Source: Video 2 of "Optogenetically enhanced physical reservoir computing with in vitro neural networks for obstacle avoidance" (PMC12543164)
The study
The authors grow cortical neurons from embryonic day 15 mice in a dish, stimulate them with patterned blue light, read their activity by calcium imaging, and use the culture as a "reservoir" whose signals are fed to a trained linear readout.

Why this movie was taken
It records the closed-loop driving task on screen. Neurons carry the light-activated actuator CheRiff (eGFP-tagged) and the red calcium indicator jRCaMP1b (brighter when calcium rises), shown in grey. Top left is the camera view; bright rings are blue-light stimulation for a left- or right-lane obstacle, switched on when the car is close to it. Small green circles are probably the neurons read out. Below is a brightness plot; in the middle, a two-lane road with cars (the blue one is probably the controlled car), counters and a time in seconds; at right, camera and car settings. Title cards give phase, vehicle speed and playback rate (3X on the first). No scale bar is visible in the frames supplied.

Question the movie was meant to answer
Can signals from the culture, through a readout whose weights are adjusted online, steer the car around obstacles?

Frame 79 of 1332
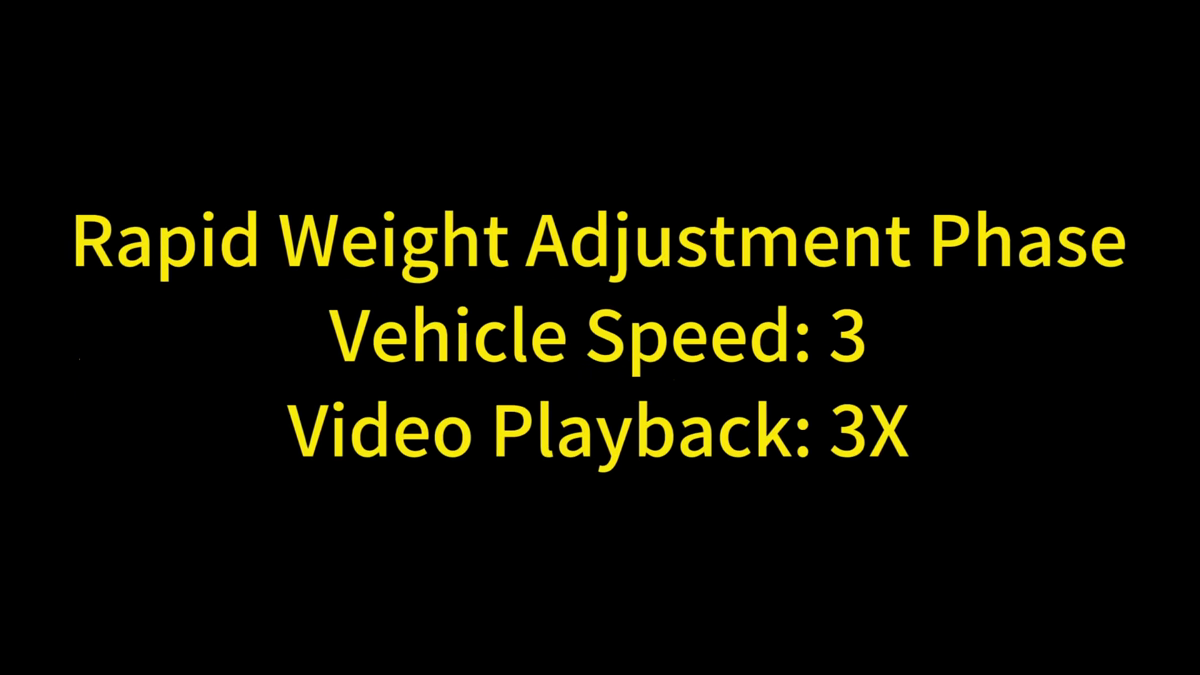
The system is a living network of cortical neurons, taken from embryonic day 15 mice and rewired in a dish through new axons, dendrites and synapses. Blue light opens CheRiff, a cation channel, so lit neurons depolarise and fire. Voltage-gated calcium channels then admit calcium, which jRCaMP1b reports as brightening. In cultures like this, spikes spread through excitatory synapses while inhibitory neurons limit them, and calcium signals outlast the spikes by hundreds of milliseconds or more. That spread and fading memory are what make a network usable as a reservoir: different light patterns should leave different activity patterns across the cells.

The experiment asks whether the responses to left- and right-lane obstacle patterns differ enough, and repeat reliably enough, for a linear readout to steer the car. The weights being adjusted belong to that readout, so better driving would not by itself show that synapses had changed.

No neurons are visible yet, so their resting activity and health cannot be judged. The title card announces the rapid weight adjustment phase at vehicle speed 3, so the readout is probably still poorly tuned. Playback is 3X, so calcium rises and decays will look three times faster than they were in the cells.

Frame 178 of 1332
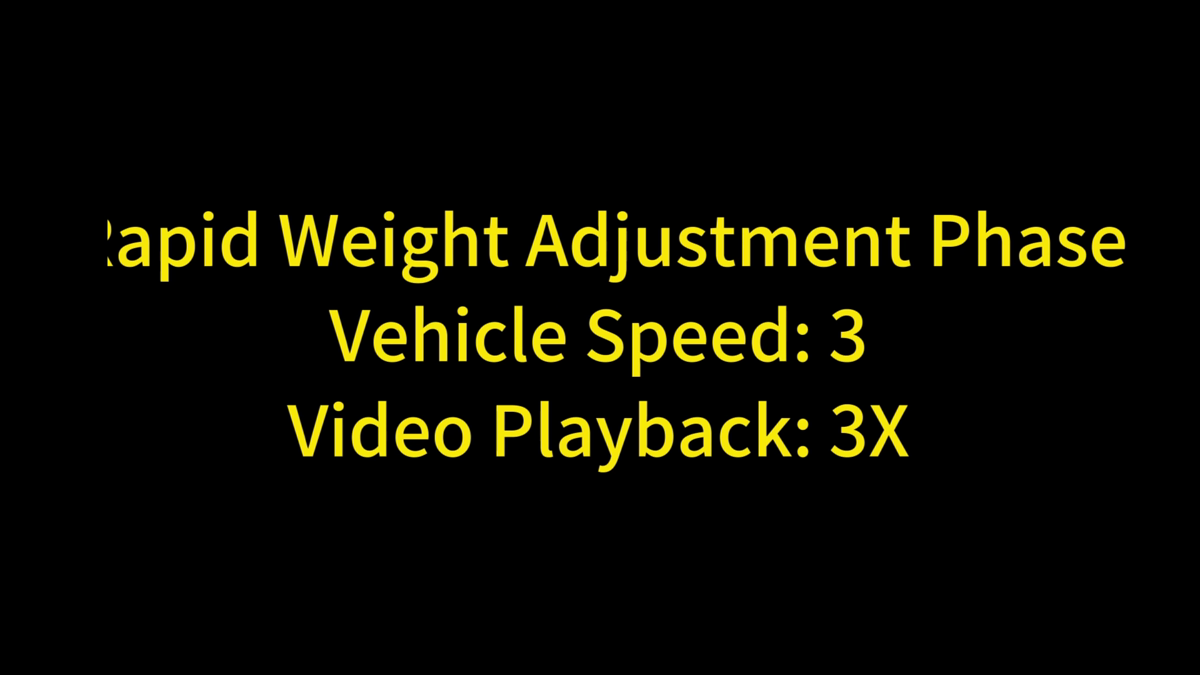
The neurons are still out of view: the title card has stayed up and is only starting to be wiped away, so this interval says nothing about their firing, calcium or any adjustment of the readout. Time spent on the card should not be counted as resting time for the culture.

When the cells appear, the first thing to judge is their activity before any stimulus, because cortical cultures often fire spontaneous network-wide bursts that could swamp the difference between left- and right-lane patterns. Brightening during blue light will also need care, since stray stimulation light or eGFP emission could reach the camera. A rise that outlasts the light, or appears in cells outside the lit rings, would be better evidence of calcium entry and, in the unlit cells, probably of synaptic spread.

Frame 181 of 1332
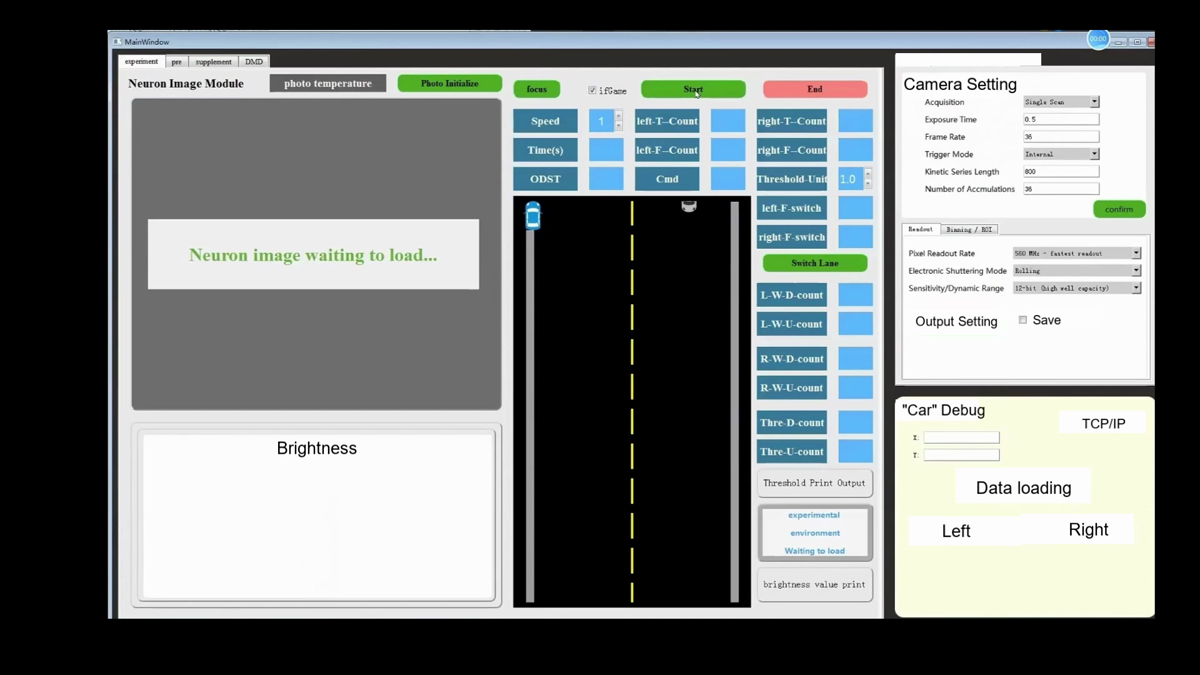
The culture is not yet driving anything, and its activity still cannot be seen: the camera panel is waiting for a neuron image, and the brightness plot and counters are empty. The neurons are probably firing spontaneously in the dish, as cortical cultures generally do, but nothing here shows it. With no stimulation pattern visible, there is also no sign that CheRiff is being opened.

The camera settings bear on what can be learned from the cells. If the listed frame rate of 36 means frames per second, each frame spans about 28 ms. That is fast enough to follow jRCaMP1b signals, which last hundreds of milliseconds, but too slow to separate spikes within a burst. The readout would therefore receive each neuron's smoothed recent firing. The speed box shows 1 although the card announced 3, so this is probably the state before the run is started.

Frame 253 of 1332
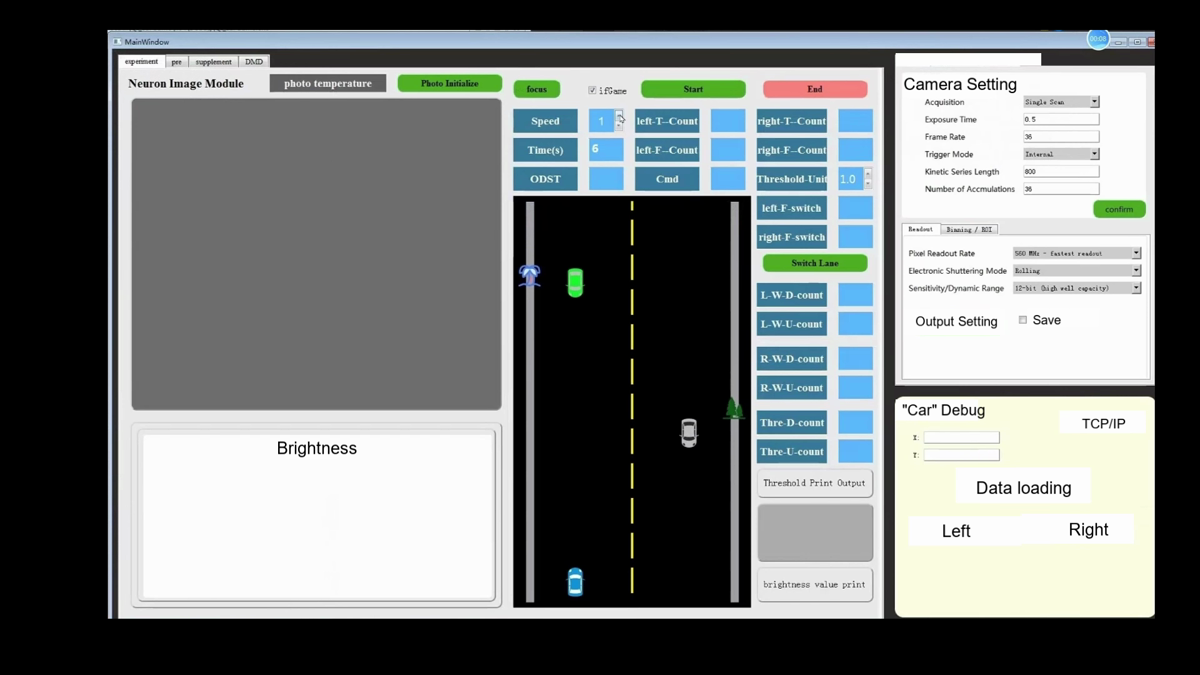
The task is now running, but the culture is still not seen to take part. The clock reaches 6 s and obstacles advance, yet the neuron view and brightness plot stay blank and the command box and counters stay empty. The blue car holding the left lane is therefore its starting condition, not a decision drawn from neuronal calcium. The grey car in the other lane is no threat to it; the green car ahead in its own lane is the likely first test. That car is still distant, so CheRiff would not yet be expected to be driven.

These seconds probably leave the network to its own spontaneous activity. In such cultures, the time since the last burst alters excitability and transmitter release, so the same first pattern could evoke a strong or weak response.

Speed still reads 1 after the start, so my earlier reading of it as only a pre-start value was wrong.

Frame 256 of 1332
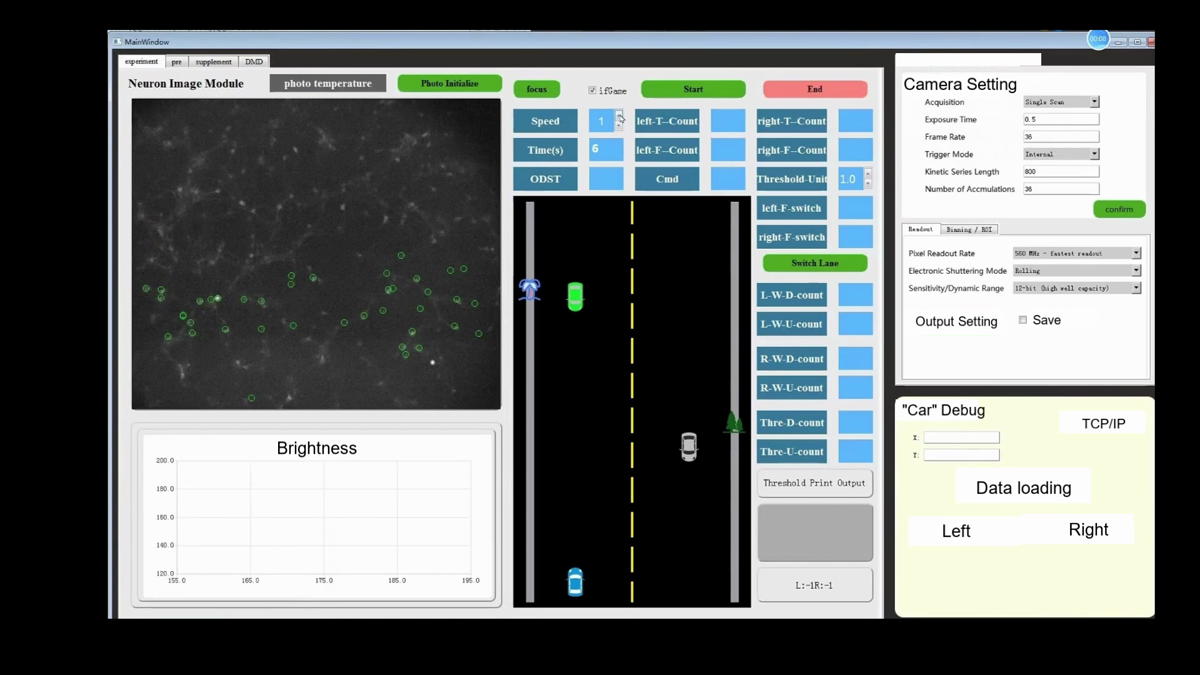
The cultured network comes into view with many of its neurons bright at once: somata lying singly and in loose clusters stand out across the whole field, as do faint processes that are probably bundled axons and dendrites. No stimulation ring is on, so this looks like a network-wide burst, or its tail, rather than a quiet baseline. Cortical cultures fire such bursts spontaneously, alternating them with quiescence (PMC5567348). One image cannot prove it, because jRCaMP1b brightness depends on expression as well as calcium; the test is whether the cells now dim together. The two brightest spots may be active neurons, strong expressers, or calcium-overloaded, unhealthy cells; only one is circled.

Roughly forty circles, probably the readout neurons, occupy mainly a band across the lower half, leaving many visible cells unsampled. If light falls elsewhere, their signals would have to arrive through synapses.

The brightness axes hold no trace, and L:-1R:-1 is probably a placeholder. With the obstacle still distant, the culture is being watched but not yet steering.

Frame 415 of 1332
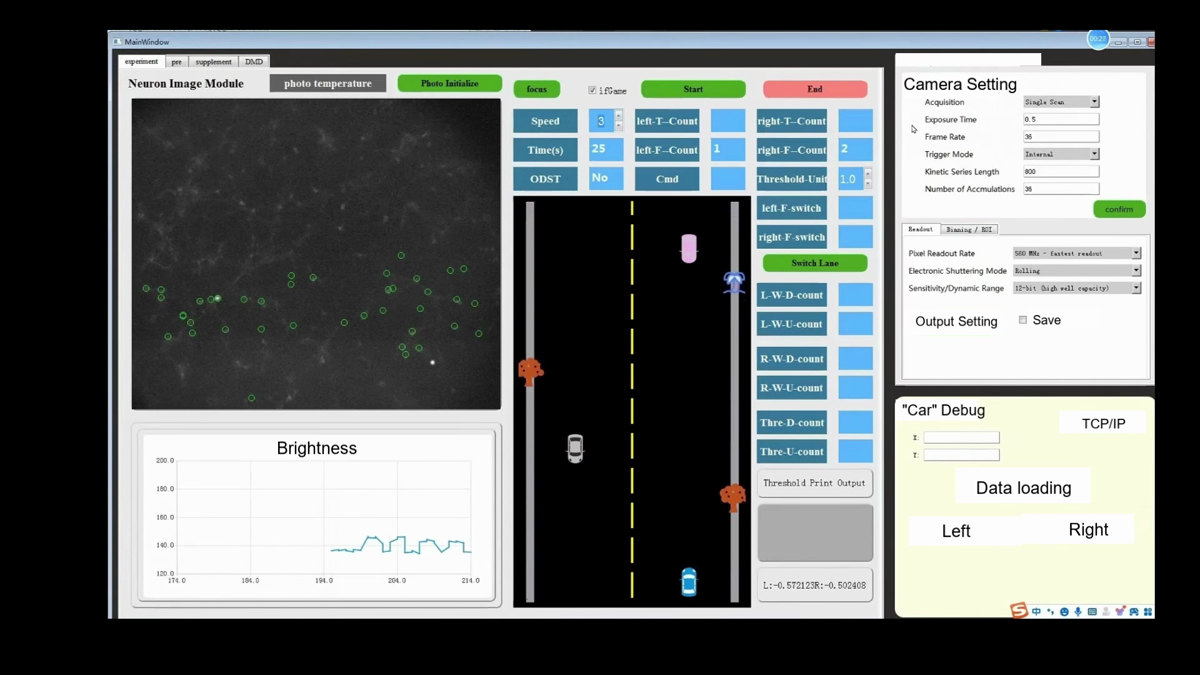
The culture first comes down from its burst: with no ring on, circled and uncircled neurons dim together over about 4 s, as expected when firing stops and calcium is pumped out. Blue-light rings then open CheRiff in two neighbouring territories, one for left-lane and one for right-lane obstacles. A few neurons inside each ring brighten and stay slightly brighter just after it goes off, which stray light alone would not do. The circled neurons all lie outside the rings and do not brighten measurably, so synaptic spread to them is not shown, while haze from the rings reaches the nearest of them. The brightness trace rises about 10 units above 136 in step with the light and probably reports mostly the ring itself.

Rapid adjustment shows in the outputs. L climbs from -0.97 to 0.12 over two left pulses, and the car moves right as L passes zero. R then climbs from -0.98 to about -0.07 over two right pulses without crossing, and the car stays put. Since the circled cells show no growing response, this climb is most simply weight change. Counts reach one left-F and two right-F, probably failures.

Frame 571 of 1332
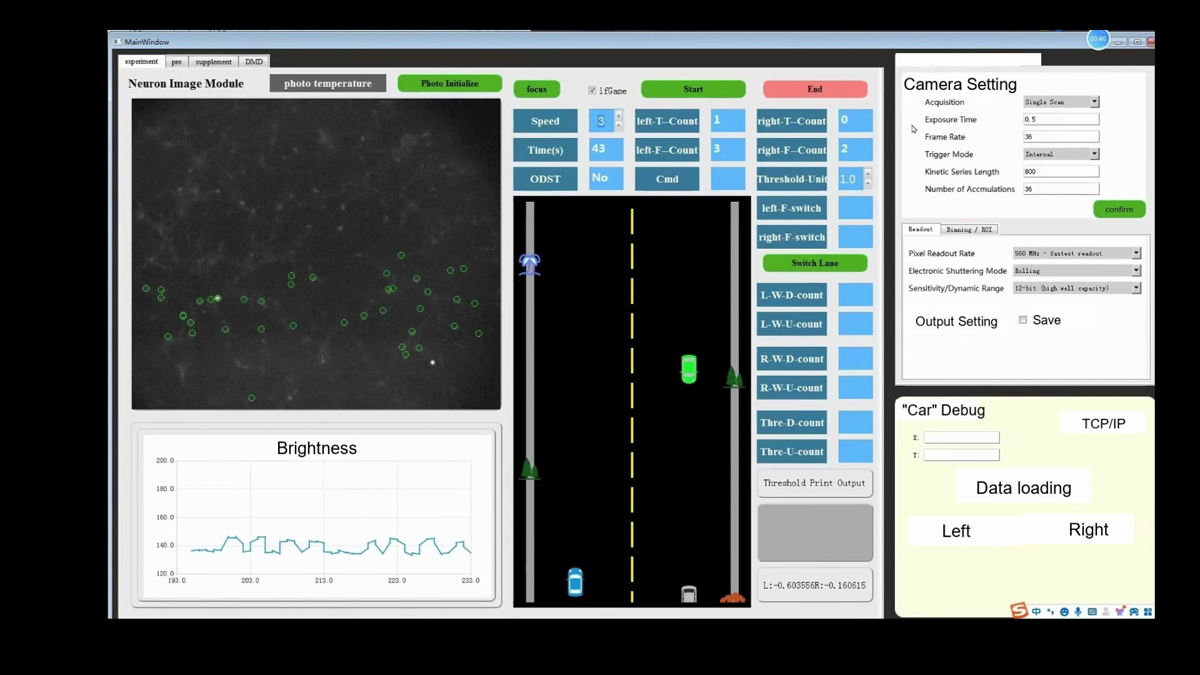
The culture receives two more pulses in each territory, and its readout now separates them: the matching output rises each time while the other stays low. The car appears to change lane when an output passes zero. R reaches 0.04 and the car moves left; L then peaks near -0.12 and the car stays in the obstacle's path (left-F two); L next reaches 0.08 and the car moves right, but only after left-F has become three; finally R reaches 0.06 and it moves left again. The first leftward move earned left-T one, so the T counters probably tally correct moves by direction; the later moves earn none.

This improvement could lie wholly in the trained weights. The circled neurons still show no measurable rise during either pattern, although this same culture could brighten them strongly when it burst earlier. The brightness trace again rises to about 143–146 and returns near 136. Its points fall on whole seconds, so sloped edges say little about calcium, and its height mainly follows the ring's own light. No network-wide burst interrupts these trials.

R (-0.16 against -0.60) is still falling after the last right pulse as the second right-lane obstacle passes clear.

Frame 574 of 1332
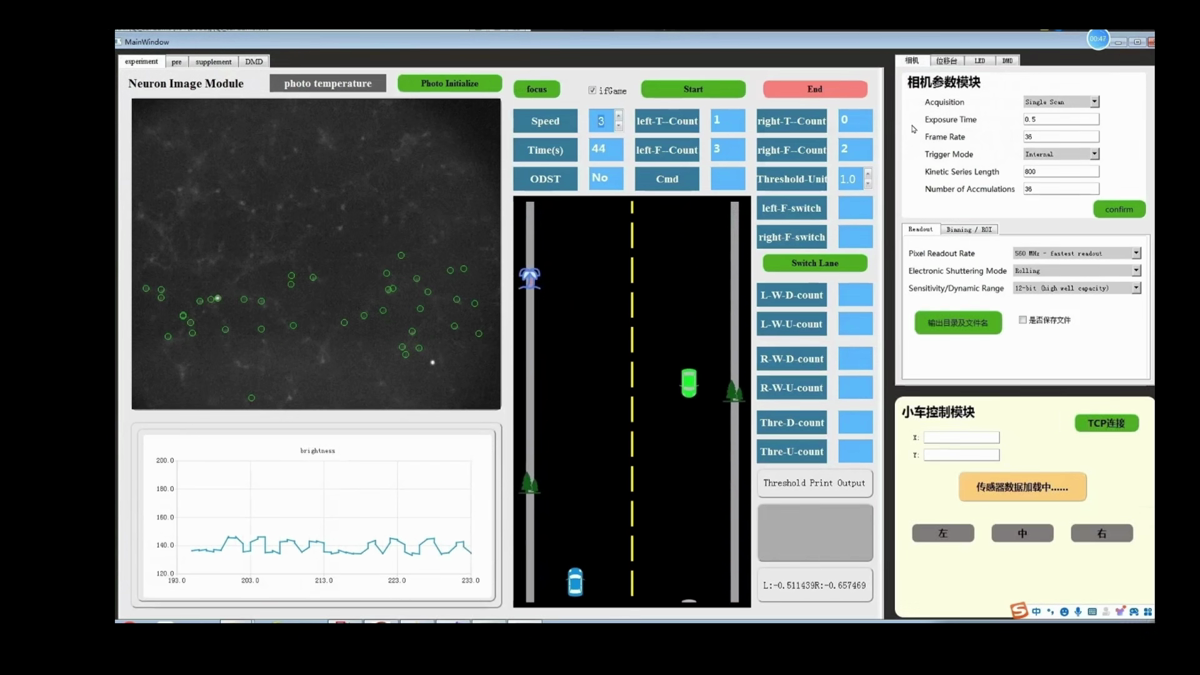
The culture is between stimuli, and the right-lane preference it had left in the readout has faded. Within about 1 s on the task clock, R falls from -0.16 to -0.66 while L changes little (-0.60 to -0.51), so L is now slightly higher. With no blue-light ring on, CheRiff channels should have closed, and the stimulated neurons are probably pumping out calcium as jRCaMP1b dims. A short memory of this kind would be useful because one obstacle should not bias the response to the next. The end of scattered light, a weight update or software averaging could also lower R, and the brightness trace has not visibly advanced to help decide.

The circled neurons look unchanged, with no rebound or network-wide burst. The obstacle has almost left the road and the car keeps its lane, but left-T, the count a leftward move should earn, stays at one, so this clearance gets no visible credit. The next right-lane car is distant.

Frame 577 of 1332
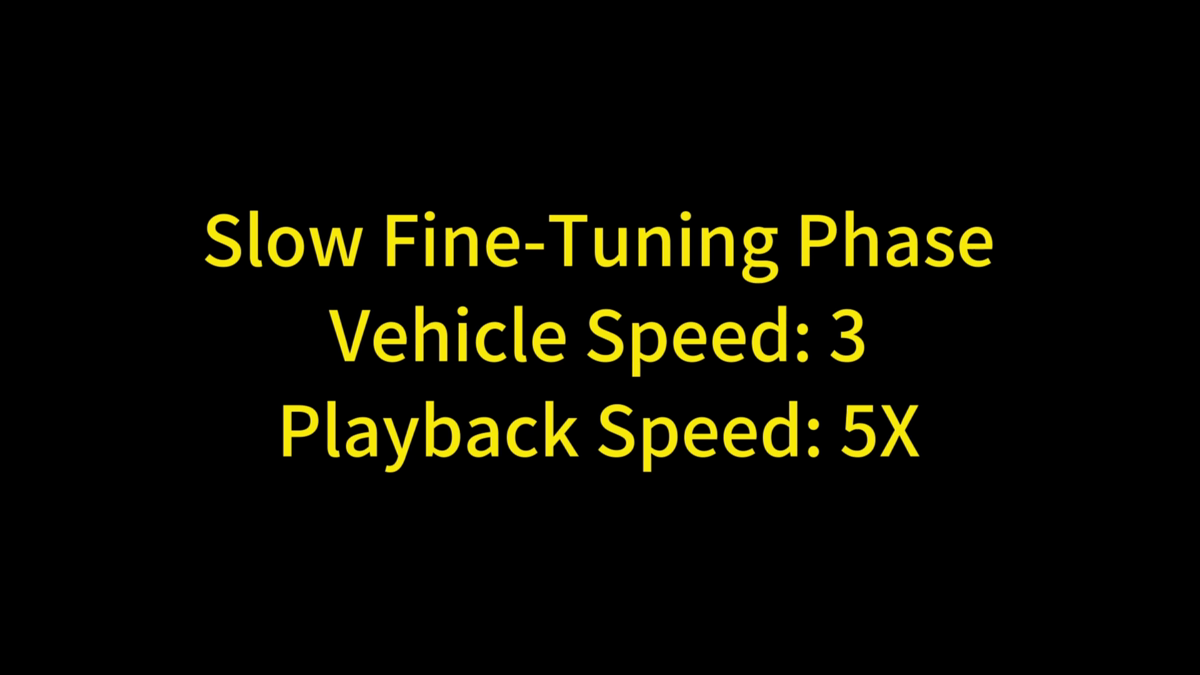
The neurons are out of view as the movie cuts to the slow fine-tuning phase, so this interval shows nothing of their firing or calcium, and the unseen time cannot be counted as rest. The last view of the rapid phase showed one left-T, three left-F, no right-T and two right-F, so a well-tuned readout had not been demonstrated.

The name suggests smaller weight changes per trial. That would suit living neurons, whose response to an identical light pattern varies with spontaneous bursts, synaptic depression and recent activity: small steps average over this variability, whereas large ones can chase a single odd response. Slow drift in excitability or indicator bleaching could still need tracking.

The announced vehicle speed, 3, matches the setting just before the cut, so the neurons should get similar recovery time between pulses if obstacle spacing is unchanged. At 5X playback, calcium changes will look about 1.7 times faster than before without any change in the cells.

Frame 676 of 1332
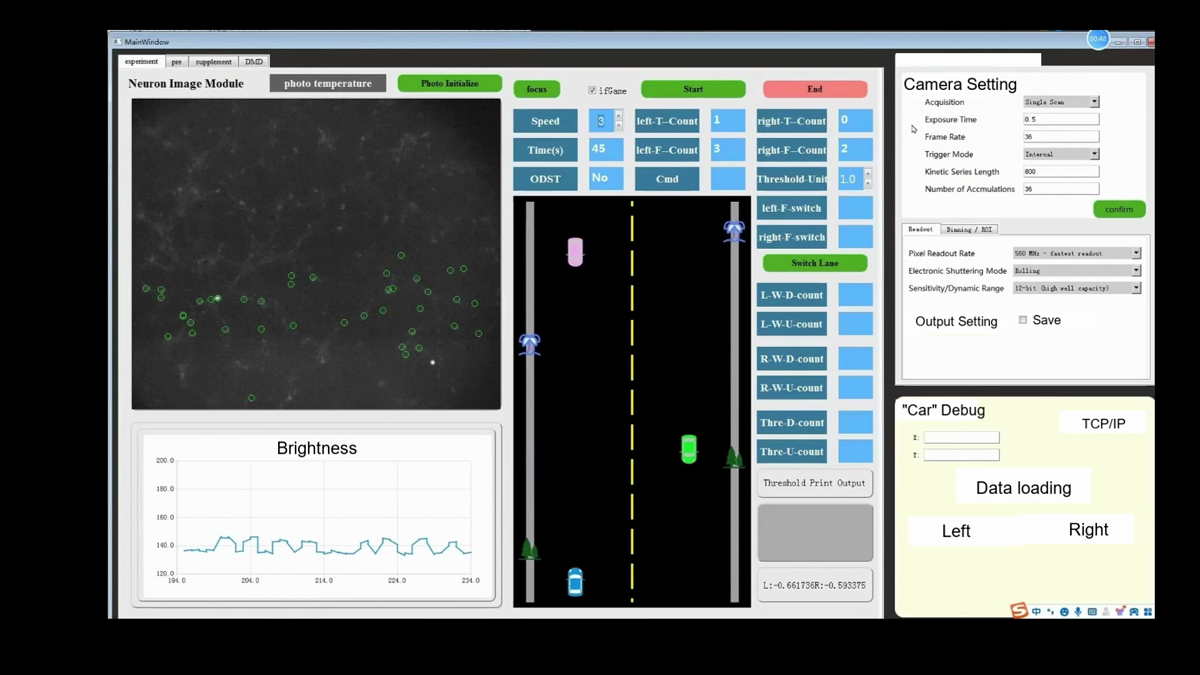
The same culture is sitting between stimuli, with CheRiff undriven: no blue-light ring is on, ODST reads "No", and the neurons show no field-wide brightening, so no lingering network burst is evident. The counters still read one left-T, three left-F, no right-T and two right-F, so fine-tuning probably continues the same run with a network already conditioned by earlier pulses, and no new scored trial yet shows its effect.

The unstimulated readout now gives L -0.66 and R -0.59, reversing the small gap before the cut. Spontaneous firing, calcium fluctuations and camera noise could each produce this, as could a weight change, so the slight L lead I noted then probably carried little meaning.

In the brightness trace, pulses of the same kind keep nearly the same height: left-territory pulses go from about 146 to 145 and right-territory pulses stay near 143–144, with returns to about 135. There is thus no sign of rundown, although a trace dominated by the ring's own light would miss a modest fall in the cells' response. The nearer obstacle is in the other lane; the one in the car's own lane is still distant.

